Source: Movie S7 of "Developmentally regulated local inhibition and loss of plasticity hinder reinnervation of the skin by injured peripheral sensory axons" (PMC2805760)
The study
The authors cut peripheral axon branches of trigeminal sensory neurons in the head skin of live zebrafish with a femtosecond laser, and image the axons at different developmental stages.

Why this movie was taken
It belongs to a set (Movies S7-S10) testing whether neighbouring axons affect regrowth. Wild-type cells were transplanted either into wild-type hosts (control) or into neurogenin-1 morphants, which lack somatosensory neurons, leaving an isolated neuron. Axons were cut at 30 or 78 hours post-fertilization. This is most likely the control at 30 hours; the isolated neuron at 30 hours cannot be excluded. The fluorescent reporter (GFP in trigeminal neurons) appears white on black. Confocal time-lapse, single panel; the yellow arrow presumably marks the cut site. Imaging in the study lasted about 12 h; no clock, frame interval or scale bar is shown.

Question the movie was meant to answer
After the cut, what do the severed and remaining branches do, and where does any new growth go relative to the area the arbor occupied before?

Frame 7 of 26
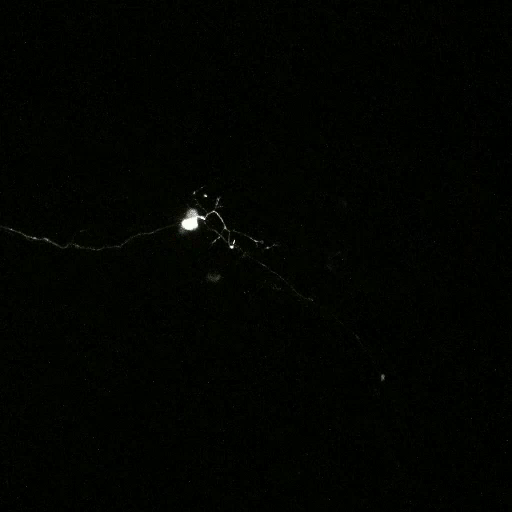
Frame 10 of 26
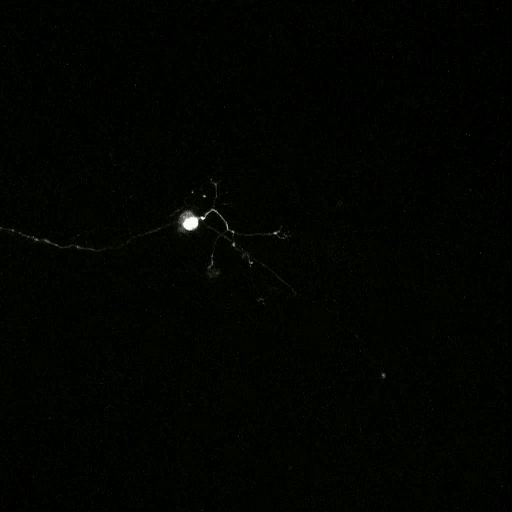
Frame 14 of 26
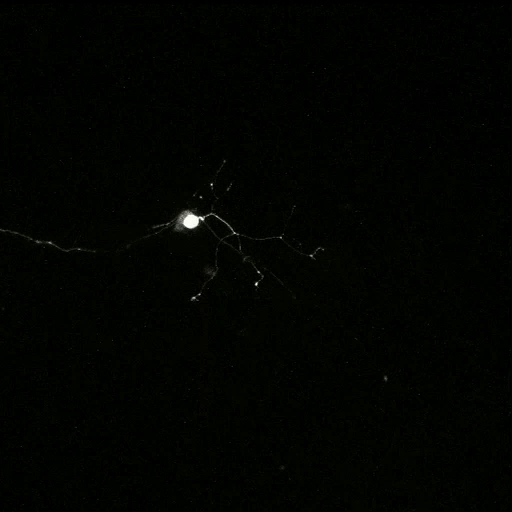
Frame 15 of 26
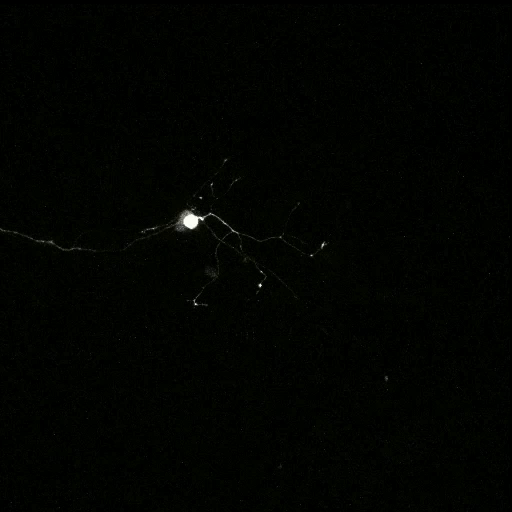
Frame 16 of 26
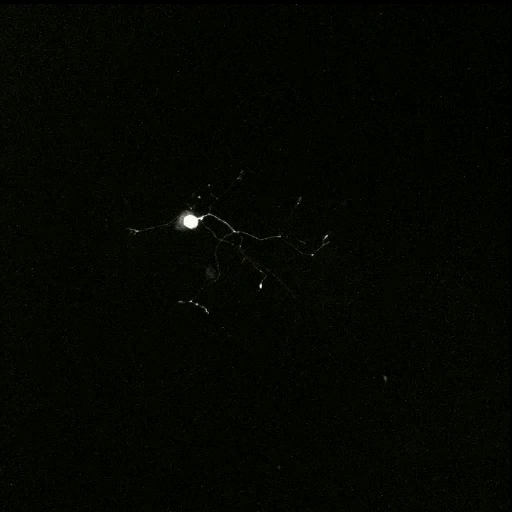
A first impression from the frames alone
The two cell bodies change their relative positions, giving a natural clue to which cell owns which process. Seen: the dim body lies mainly above the bright soma at frame 7, lies more to its central-axon side by about frame 13, and is clearly on that side in frames 22-26. The bypassing process keeps its base on the trunk side of the bright soma. The new process beside the central axon converges on the dim body, and the base of the highest process lies close to it. Inference: the bypassing process more likely belongs to the injured neuron, and some supposed regrowth may be the dim neuron's own development. The soma shift itself could reflect rearrangement within the ganglion, pull from the regrowing trunk, or small rotation of the larva.

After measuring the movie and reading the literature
Two touching nerve cell bodies shift slightly
In one movie, dim fluorescence touching an injured nerve cell slides from above it to its left, but this does not show which fibre belongs to which cell, and the paper's own tracing had already left out the doubtful fibres.

The deciding tests, z-stack tracing or photoconversion, cannot be run on this projection. Ownership of the processes and the cause of the motion are therefore untested.

What is seen, in 1 of 1 cell: dim fluorescence pressed against the saturated soma of the injured neuron shifts from above it (74 degrees, frame 7) to its left (188 degrees, frame 26), about 13 pixels. Nine of nine threshold pairs give the same direction and end points, although the value at frame 13 varies from 121 to 167 degrees. The larva did not turn in the plane: a distant spot holds its bearing within 1.5 degrees and its distance within about 5 pixels. But the dim signal is not one resolved cell. An upper and a lower-left lobe coexist at frame 7 before merging, and a two-body fit failed. Frames 1-6 are one still, so nothing can be timed against the cut.

The large swing does not repeat: 0 of 2 other movies with a measurable pair. In file 09 the bearing shows no consistent rotation although the bodies approach; in file 10 it changes 13 degrees. Neighbouring somata thus shift a little in all three, but this size of swing is a single case. Trunk pull is disfavoured because the swing runs ahead of the trunk's straightening, yet the two overlap in time. Out-of-plane roll is open.

The ownership inference fails as argued. The bypassing process keeps its base fixed, but its path under the soma cannot be extrapolated, and a process from a cell beneath would look the same. Fig 3D is very probably this neuron. It draws no post-cut line for the bypassing process, nor for the one beside the central axon or those directly above the soma. That points to an uninjured parent for the bypassing process, contrary to the reader, and agrees with the reader that some processes are not regrowth. Several facts count against certainty: a green, injured-cell branch runs along the nearer part of the same diagonal; the diagonal loses brightness (59 to 18) and its bright tip (59 to 5) after the cut while the central axon does not, so one strand there was lost; the base looks nearer the bright soma; and omission from a drawing is indirect. I give the uninjured parent 70%.

All four figures were viewed; supplementary text was unavailable. Passive displacement and intermixing of zebrafish sensory neurons is known in the olfactory placode (PMC5561127). What remains new is one unreplicated, ambiguous example. It does not change the paper's conclusion, whose tracing of this neuron leaves these processes out of the regrowth.

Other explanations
Pull by the regrowing trunk, about 15%: the trunk bend falls from 6.4 px (frame 7) to 4.8 (13), 2.8 (18), 0.9 (22), -0.6 (26), while the bearing has done roughly 45-80% of its swing by frame 13 depending on threshold and about 85% by frame 18. The swing leads, but both proceed together for much of the movie, so pull is disfavoured, not excluded.
Out-of-plane roll or growth of the head, about 15%: the far spot excludes in-plane rotation only.
Upper lobe is part of the bright neuron and only the lower-left body is a second cell, about 10%: both coexist at frame 7 and the upper fades; but it also sweeps left continuously.
Drift, repeated frames or saturation as the whole cause, under 5%: relative measure, unsaturated pixels, 9 of 9 thresholds agree; frames 7-26 all differ; frame 16 is noisier.
First reader's view, the surviving bypassing process belongs to the injured neuron: about 30%.

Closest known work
PMC5561127 (passages opened; nearest for the motion): zebrafish olfactory placode neurons are displaced mainly passively by neighbours, with short-range intermixing, also after axon ablation. Same: sensory cell bodies shifting among neighbours. Differs: organ, earlier stage, larger directed movement. 
PMC10651105 (passages opened): zebrafish statoacoustic ganglion, neuroblast migration tracked to 34-36 hpf. Differs: ganglion, migrating neuroblasts. 
PMC2805760 (opened, source): same neuron traced in Fig 3D; soma motion not mentioned. 
PMC2726581 (passages opened): same laboratory's method; those passages say nothing of soma rearrangement. 
Left as new: one unreplicated example of a dim neighbour shifting about 13 px beside an axotomised trigeminal soma. Searches covered titles and abstracts only.

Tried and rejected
Two-body fit to the soma region: unstable, separations jump between 2.8 and 9 px. First far-spot search used a wrong box, repeated correctly. Near-soma spot track jumped to another spot. Line extrapolation of the bypassing process too scattered to assign a parent. Prediction of red tips from the green-tree fit missed by tens of pixels. Frame-1 halo and trunk-bend values discarded because the arrow enters the boxes. Withdrawn from my first draft: that low brightness supports the dim parent, that file 09 rotates like this movie, and that the timing rules firmly against trunk pull.

